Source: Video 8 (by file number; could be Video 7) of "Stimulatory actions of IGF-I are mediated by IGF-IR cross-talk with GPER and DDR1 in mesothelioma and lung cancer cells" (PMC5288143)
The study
The authors work with IST-MES1 human malignant mesothelioma cells and A549 lung cancer cells, and test how the growth factor IGF-I acts on them and whether the receptors IGF-IR, GPER and DDR1 are involved.

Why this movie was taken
Videos 7-12 are the knockdown series in IST-MES1 cells. Cells in 6-well plates were transfected for 24 h with an unrelated control shRNA or with shRNA against IGF-IR or GPER, then treated and filmed. Which shRNA this file shows, and whether the cells got vehicle or IGF-I, is not labelled and is unsure. Single panel, greyscale transmitted-light image, no fluorescent marker mentioned. Images were taken every 10 min for 8 h at 37 °C and 5% CO2 on a Cytation 3 imager; no clock is printed. Scale bar 200 µm.

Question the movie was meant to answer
How much do the cells move and change shape over 8 h in this condition, for comparison with the other conditions in the series?

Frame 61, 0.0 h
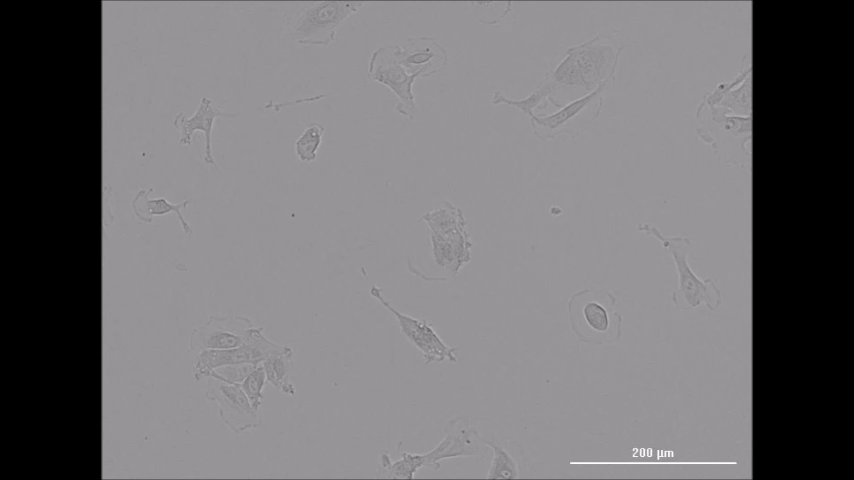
These IST-MES1 mesothelioma cells crawl by polarising: actin polymerisation driven by Rac and Arp2/3 pushes out a flat lamellipodium, integrin adhesions grip the plastic, and Rho-driven myosin contraction pulls the rear free. In many cell types, IGF-I binding to IGF-IR feeds this machinery through PI3K and ERK; in liver cancer cells, for example, depleting IGF-IR reduces migration (PMC9875405). The study asks whether GPER and the collagen receptor DDR1 contribute too, so the knockdown series tests how much migration remains when IGF-IR or GPER is depleted. The file's opening title reads vehicle and shRNA with no target named, so these are probably the untreated cells with control shRNA, the baseline of the series.

The cells are adherent, sparse and varied in shape, with plenty of free substrate to move into. Several are already polarised: the spindle cell in the close-up has a ruffled, spiky broad end and a long thin process about half its body length, probably a tail, with a detached fragment beyond its tip that may be membrane left behind. Others carry thin, fan-like lamellae, and one has an almost round skirt of lamella around a compact, thick body, so it is spread without a clear front. A few cells form small islands with close borders, suggesting cell-cell contact, although recent division could also group them. One still frame shows polarity but not movement, so these directions remain predictions.

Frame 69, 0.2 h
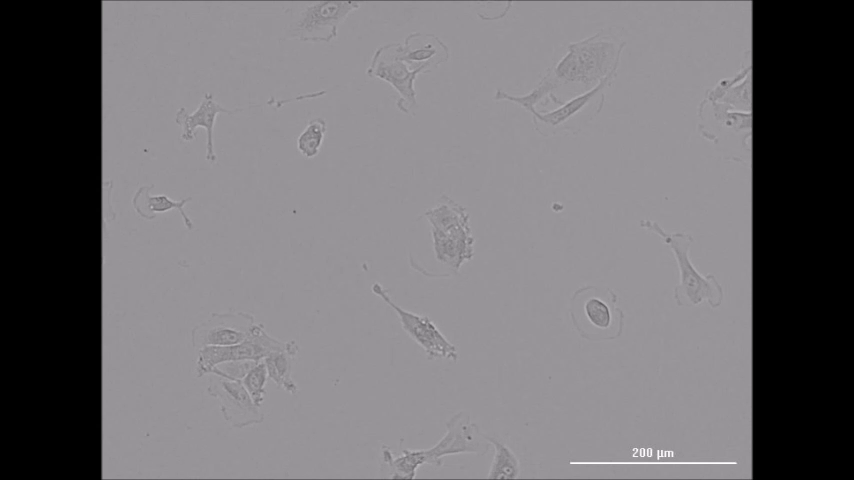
In these ten minutes the cells remodel their edges without clear body displacement. The whole field, debris included, shifts together by a few micrometres, so that shared movement is not migration. Once it is discounted, cell bodies and islands keep nearly the same positions. Crawling at a few tenths of a micrometre per minute, common for cultured carcinoma cells, would be hard to detect over one interval.

The spindle cell draws in some of the spikes at its broad end while its tail stays anchored, so that end is not yet a stable front; local actin turnover and myosin contraction probably pull back poorly adhered protrusions. The fragment beyond the tail stays put relative to the substrate, which fits membrane left behind but does not prove it. The central cell keeps its broad, thin lamella opposite a ruffled margin, and the round-skirted cell remains spread without a clear front. One interval is too short to set the basal motility of these vehicle-treated cells.

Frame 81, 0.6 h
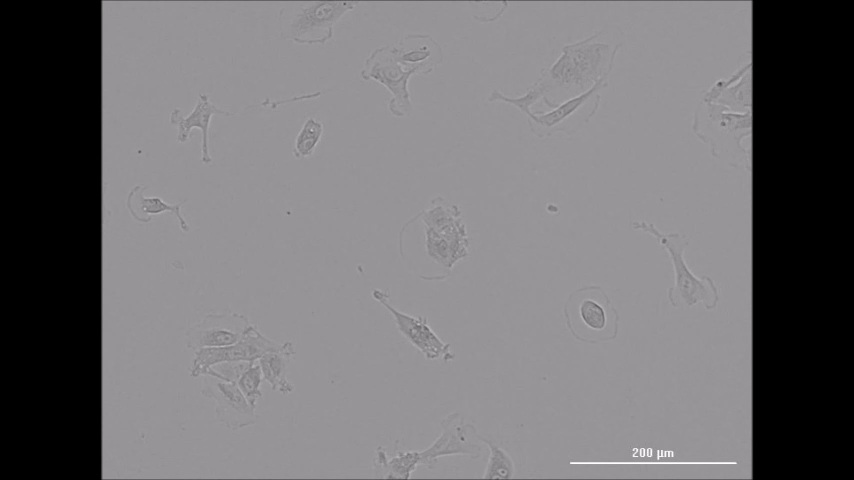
The spindle cell is now shortening from behind: its tail tip has moved roughly 9 µm toward the body relative to the substrate, while the fragment beyond it stays put and the gap between them widens. This corrects the earlier view of an anchored tail and strengthens the reading of this end as the rear. Adhesions there are probably loosening under myosin tension, but the opposite end barely advances and still ruffles, so retraction is outrunning protrusion.

The central cell shows the reverse imbalance. Its thin lamella extends about 5 µm while the thick body and ruffled far margin hold their place, probably because actin growth pushes the membrane out before adhesions and contraction can carry the body along. In the upper cluster, one cell's narrow process broadens into a rounded lobe, and the small compact cell becomes smoother and more tapered.

The round-skirted cell stays in place. Edge dynamics are therefore active in this condition, but net migration remains small.

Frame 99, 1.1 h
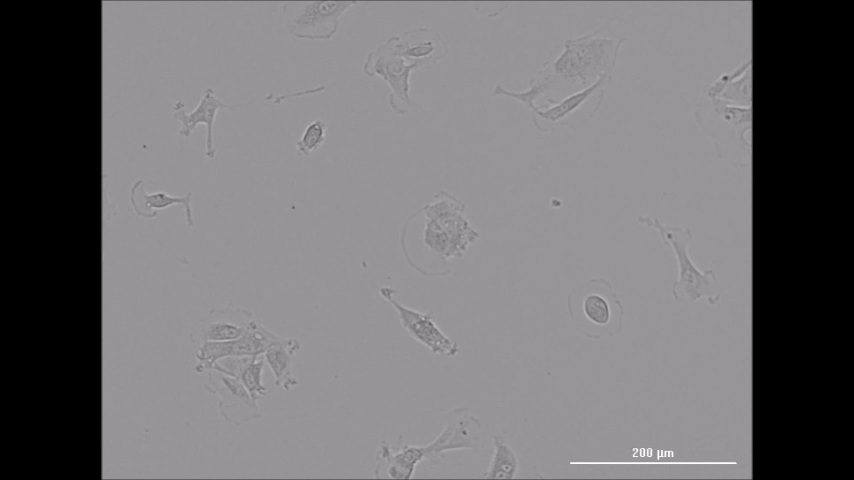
The cells still cycle between pushing and pulling at their edges, with little net travel. Once the shared shift of the field is discounted, the spindle cell's tail draws in about another 5 µm, more slowly than before, and the gap to the stationary fragment widens. Its opposite end collapses from a forked tip to a blunt one without advancing, so contraction is shortening the cell rather than moving it forward; probably new protrusions there fail to form lasting adhesions.

The central cell now pushes out on two opposing sides: its thin lamella gains a few micrometres and a continuous curved rim, while part of the ruffled margin extends 5-6 µm the other way. Competing fronts would help explain why its body stays put.

The small compact cell shortens by several micrometres, mostly from one end, and becomes spiky, reversing its earlier smoothing. Partial detachment, or early rounding before division, could explain this. The round-skirted cell's body remains stationary.

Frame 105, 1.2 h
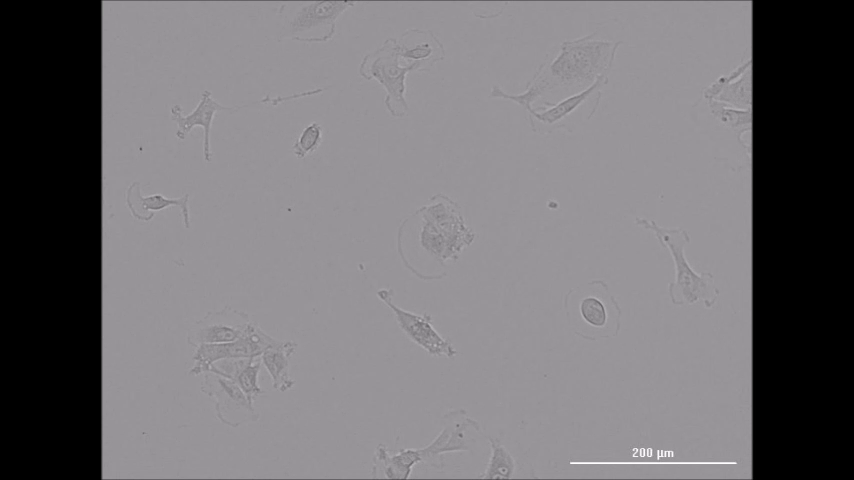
The cells pause. With the shared shift of the field subtracted, the spindle cell's tail tip stays the same distance from the stationary fragment, within about 1 µm, and its opposite end gains no ground either. Its earlier shortening was therefore episodic: roughly 9 µm, then 5 µm, then almost nothing. The remaining tail adhesions are probably holding against myosin tension for now. Both tips still reshape slightly, so the cell remodels its edge without moving.

The central cell also stalls. Its broad lamella and ruffled margin hold their positions, while the angular top edge rounds into a smoother arc, as if local actin growth evened out the rim without advancing it.

The small compact cell neither shortens further nor rounds up. It stays oval with short spikes, which weakens the idea of early mitotic rounding or progressive detachment, though one interval cannot exclude them. The round-skirted cell stays put.

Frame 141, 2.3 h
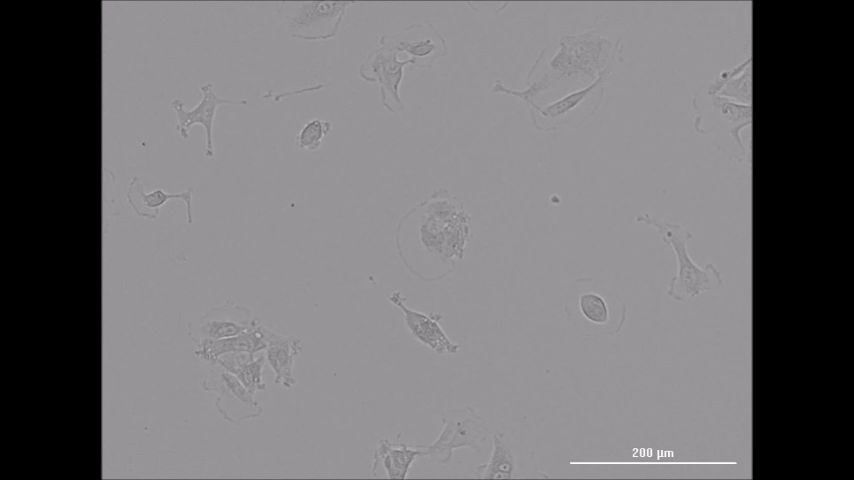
The spindle cell resumes pulling in its rear, still without moving its front. Relative to stationary debris, the tail tip moves about 15 µm toward the body while the opposite end gains almost nothing, so contraction again shortens the cell. The fragment behind it, steady until about 1.9 h, then travels roughly 20 µm toward the cell. A thin thread joins the two, so my earlier reading of a detached fragment was wrong: it is probably the still-attached end of a retraction fibre, which was anchored until its adhesion gave way under tension. The star-shaped cell's long process behaves differently. Its straight outer segment stays in place, as it has from the start, but the very faint thread across the gap to the cell is now hard to see and the cell-side stub ends in a dark bulb, so this tether has probably thinned further rather than pulled anything in.

The central cell begins to favour one front: its lamella advances about 5 µm while the opposing ruffled margin withdraws by at least as much. The small compact cell becomes rounder and lobed at its edges, reviving weakened adhesion or early rounding as possibilities.

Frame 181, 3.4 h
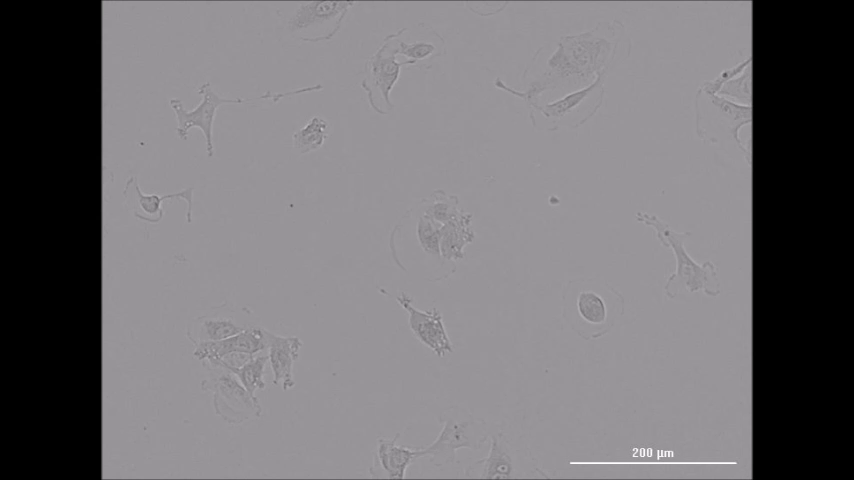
The spindle cell is now contracting from both ends. Against stationary debris, its tail draws in about 10 µm and its ruffled opposite end, instead of advancing, swings aside and withdraws several micrometres. The trailing bead comes about 20 µm closer along a visible thread, supporting the retraction-fibre reading; myosin tension probably keeps reeling it in.

The small cell at the far left, by contrast, shifts its body roughly 8 µm away from its anchored, branched tail as its fan-like lamella reshapes. This is modest body translocation with the rear still gripping.

The small compact cell becomes flatter and more irregular, favouring re-spreading over mitotic rounding. In the upper pair, the lower cell's narrow process broadens into a rounded lamella.

Clear borders now divide the "central cell" into two or three bodies, so it is probably a tight cluster with a shared-looking skirt. A faint thread can again be made out between the star-shaped cell's stub and its outer segment, so that tether probably thinned without breaking.

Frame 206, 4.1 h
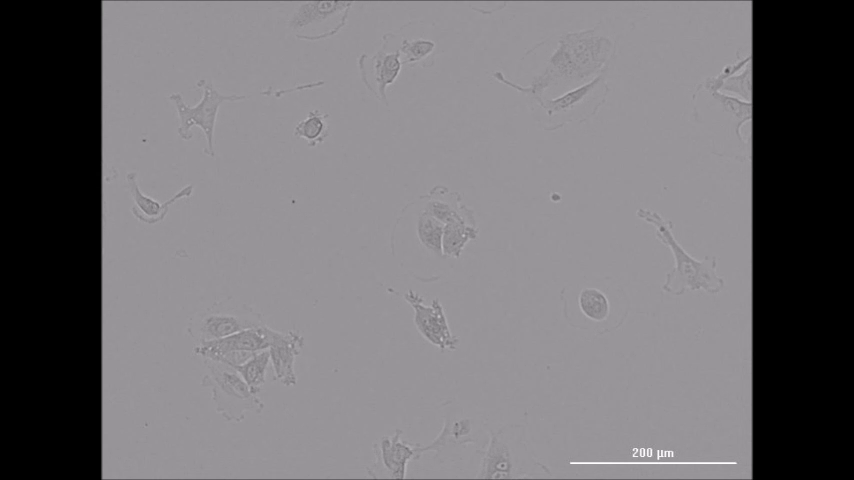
The clearest change is in the small compact cell, which rounds up within the last ten to twenty minutes, forming a thick, sharply bounded body ringed by short spikes or blebs. This undoes the flattening I took as re-spreading. It is probably losing grip while its cortex contracts; mitotic entry or early death remain possible, and only what follows can separate them.

The far-left cell keeps migrating in steps. One prong of its branched tail, about 35 µm long, holds until about 3.8 h, then is almost gone ten minutes later, as expected if an adhesion fails under myosin tension. The body shifts about 11 µm over the interval while the tail's main tip stays gripped.

In the upper pair, the lower cell's rounded lamella narrows to a thin tail and its body compacts, so that protrusion did not last. The spindle cell's tail and trailing bead both draw in about 8 µm, with little body movement. The round-skirted cell stays put.

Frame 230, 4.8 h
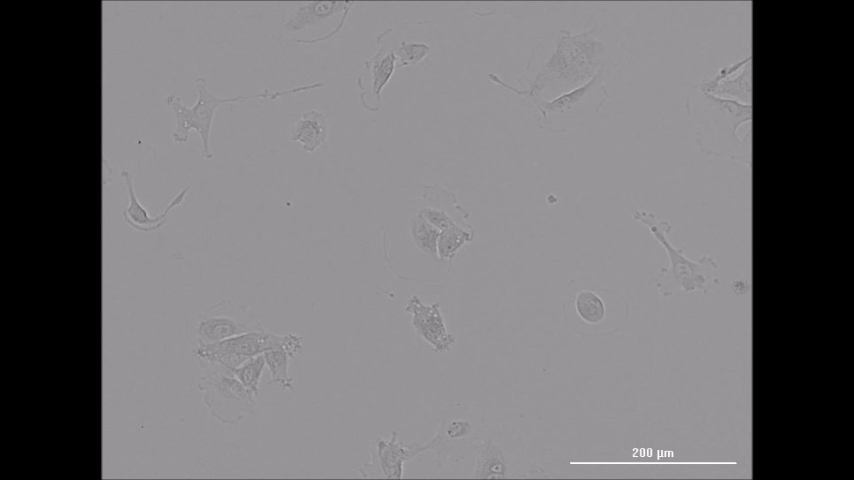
The clearest net movement is in the far-left cell, which pushes out an arc-shaped lamella between two trailing processes. Relative to stationary debris, its rim advances about 7 µm and its body about 10 µm, while the tip of one process stays fixed. That process tapers to a thin thread and its swelling slides toward the body, probably because myosin tension draws cytoplasm out of a tail whose tip adhesion still holds. The front therefore advances before the rear lets go.

The small compact cell is still thick and spiky at 4.3 h, but flattens into a lobed sheet by about 4.4 h and stays single. Its rounding was thus a brief contraction and loss of spreading, which argues against mitosis or death.

In the upper pair, the lower cell's thin tail broadens again into a rounded lamella, so this protrusion cycles. The spindle cell's tail and trailing bead draw in another 8 µm or so while its opposite end holds: shortening, still not migration.

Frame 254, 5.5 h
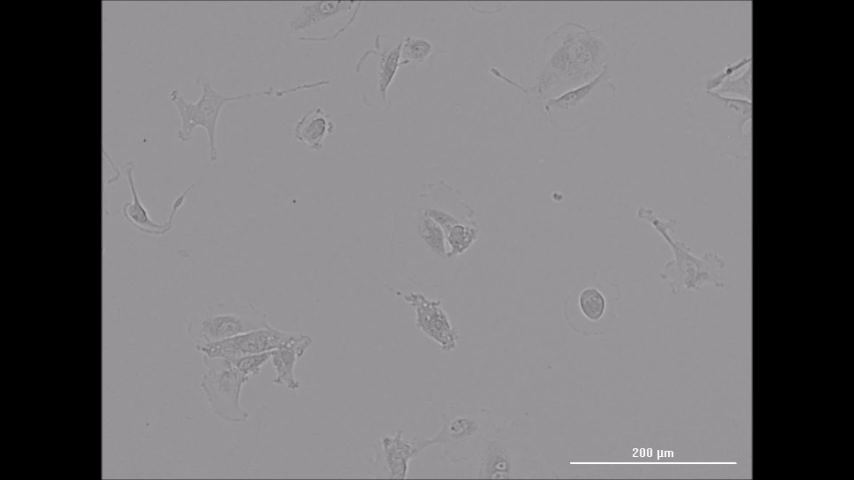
The spindle cell reverses: its tail end, which kept drawing in earlier, now pushes back out. Between 4.8 and 5.3 h, that spiky end reaches roughly 12-14 µm toward the bead, which stays fixed relative to stationary debris, while the opposite end hardly moves. Actin protrusion is probably outpacing contraction there, perhaps guided by the retraction fibre, so my calling this end a fixed rear was too firm.

In the central cluster, the right-hand cell thickens into a sharply bounded, rounded body within the last ten minutes or so, and its border with its neighbour widens. Cortical contraction with loosened contacts fits; early mitotic rounding is possible. The small compact cell, flat at 5.1 h, draws its thick part into an oval by about 5.3 h but keeps a thin, scalloped skirt, so it stays adherent.

In the lower-left island, one cell withdraws its lower process by about 5.0 h, while the long cell's knobbly end smooths into a small lamella. The far-left cell is still the one that travels: its body moves about 7 µm and its trailing swelling slides about 9 µm bodyward along its anchored thread. In the other cells, shape changes exceed travel.

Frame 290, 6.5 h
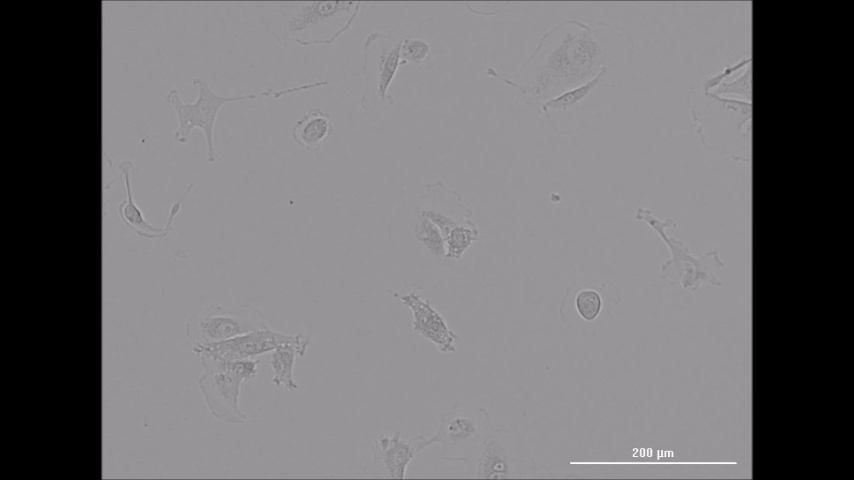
One cell abruptly loses its spreading while others stay contracted where they sit. In the lower-left island, a wedge-shaped cell pulls back the process lying under the long cell between 6.3 and 6.5 h. The process recoils roughly 20 µm, opens a gap and leaves a dense, spiky-edged body, probably because an adhesion or cell contact gave way under myosin tension.

The pictures at 5.8, 6.0 and 6.1 h repeat those of 5.1, 5.3 and 5.6 h, debris and field position included, so the apparent re-spreading of cells at 5.8 h is not biology and the clock is unreliable here. In the remaining pictures, the right-hand cell of the central cluster stays compact from 5.5 h onward, varying only in how granular and sharply edged it looks, with its widened border persisting. It does not divide, so sustained contraction with weakened contact fits better than mitosis, although a slow mitosis cannot be excluded. The small compact cell also keeps its oval body, while its scalloped skirt becomes smoother.

The far-left cell slows: its body moves about 4 µm, and its trailing swelling slides about 7 µm bodyward while the thread's tip holds. The spindle cell's spiky end barely advances toward the stationary bead, so its renewed protrusion has stopped.

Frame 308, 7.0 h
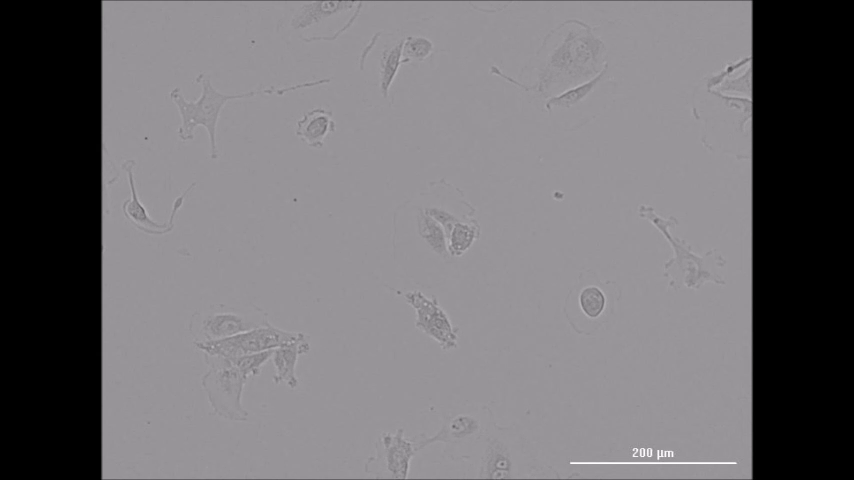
The wedge-shaped cell in the lower-left island remains bunched after its recoil, so its loss of spreading outlasts one imaging step. In the only new picture of this interval, at about 6.7 h, its body is dense and the gap under the long cell is still open, while a short spiky process has begun to project from its outer side. Renewed actin protrusion there is probable, but it has not restored the lost contact.

The pictures at 6.8 and 7.0 h repeat those of 5.5 and 6.3 h, with debris and field position unchanged. The wedge-shaped cell's apparent re-elongation, the renewed compaction of the central cluster's right-hand cell and the return of the small compact cell's scalloped skirt are therefore earlier states shown again, and they say nothing about recovery.

In the new picture, the right-hand cell of the cluster is still a single compact body and the small compact cell still sits within a thin skirt. The far-left cell's body gains only about 1 µm, while its trailing swelling slides about 4 µm further bodyward along the anchored thread, so transport along the tail continues as travel nears a halt. The spindle cell and its bead hold.

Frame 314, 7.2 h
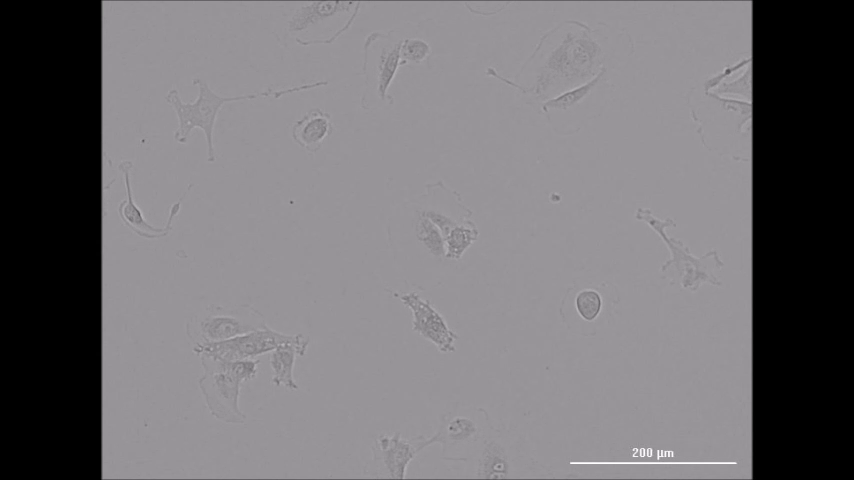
The cells give no new information at this step, because the 7.2 h picture is the 6.5 h picture shown again: cell outlines, debris and the position of the field all coincide. Living cells that were ruffling at every earlier step could not return to the same outlines together.

The apparent second recoil of the wedge-shaped cell in the lower-left island is therefore its first recoil, seen twice. The recovery that seemed to precede it was also an older picture, so this cell has lost its spreading once, and nothing here supports repeated failure of a newly made adhesion. For the same reason, the granular look of the central cluster's right-hand cell, the long cell's small angular end and the faint lamella beside the upper pair's lower cell are states already present at 6.5 h, not a new phase of protrusion.

The pictures that are new still support limited net travel for the spindle and round-skirted cells despite active edges. Whether adhesion or polarity limits it cannot be judged from a repeated image.

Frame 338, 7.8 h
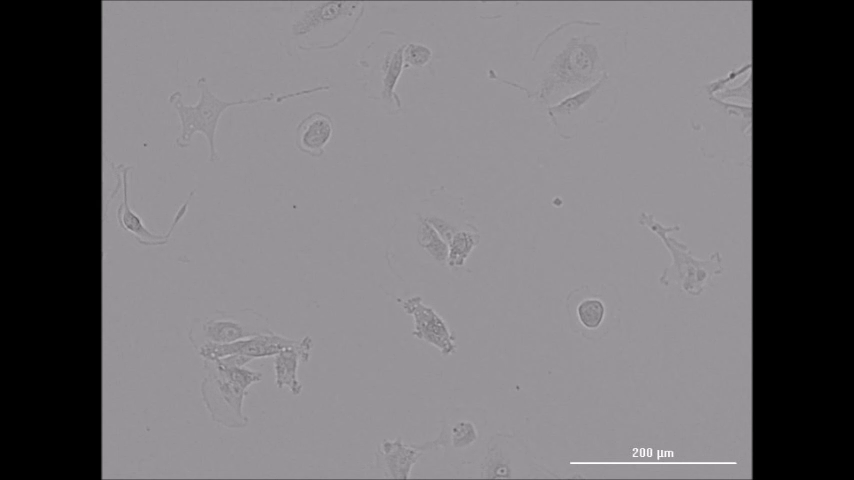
The wedge-shaped cell in the lower-left island partly regains its spreading. At 7.3 h its mass is still dense with a spiky process on its outer side; by 7.5 h the body has loosened and a pale sheet bridges part of the gap to the long cell, and both persist to 7.8 h. This fits renewed actin protrusion with fresh adhesion after a single recoil, although which of the touching cells makes the sheet is uncertain.

The right-hand cell of the central cluster remains a compact oval and gains a blebby lower edge, still undivided, so cortical tension there probably stays high. The small compact cell's skirt is smooth and slightly broader, suggesting more even edge dynamics.

The round-skirted cell's thick body shifts about 5 µm within its skirt after subtraction of the shared drift, and its pointed end blunts. The far-left cell's trailing swelling moves about 4 µm back toward the thread's anchored tip and narrows, so cytoplasm in the tail does not travel only bodyward. The spindle cell and bead hold. Near the end of filming, shape changes still exceed travel in these probably control-shRNA, vehicle-treated cells.

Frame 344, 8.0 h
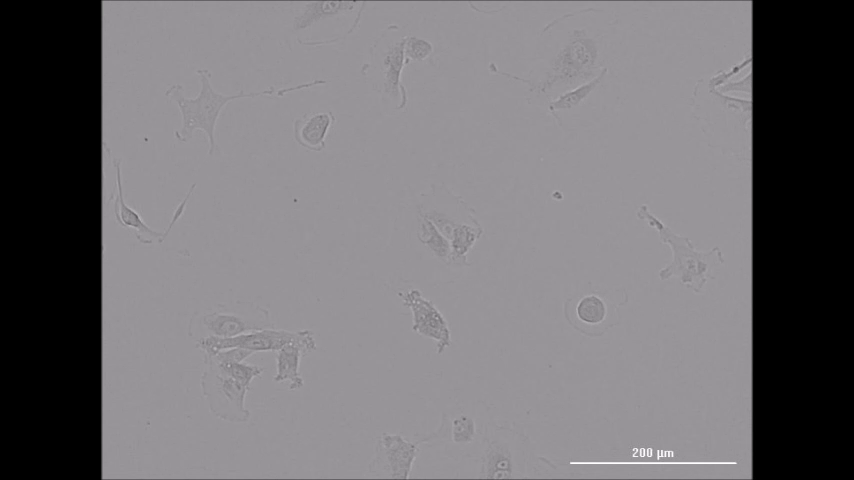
The filming ends with edges still remodelling and most cells near where they were. The most distinct change is in the round-skirted cell: its thick body, shield-shaped ten minutes earlier, becomes an almost circular disc about 30 µm across and shifts 3-4 µm, while its skirt remains and its area hardly changes. Relaxation to an even tension around the body fits; early mitotic rounding is possible but cannot be tested as the movie stops.

The spindle cell's bead and spiky end hold to within a few micrometres, while its opposite tip narrows from a blunt end to a spiky point displaced roughly 12 µm sideways. This is probably local protrusion beside a retracting corner, not a stable front.

In the lower-left island, the wedge-shaped cell keeps its pale sheet and outer spiky process, so this recovery has lasted, and the long cell's knobbly end fans into a granular lamella. The small compact cell changes from oval to teardrop, new asymmetry without travel. The central cluster's right-hand cell looks flatter, still undivided, though softer contrast may exaggerate this.

The far-left cell moves again: its body advances about 3 µm, its arc-shaped rim breaks up and its trailing swelling slides about 6 µm bodyward. Persistence seems weak in most cells, and only the companion movies can say whether knockdown or IGF-I changes it.

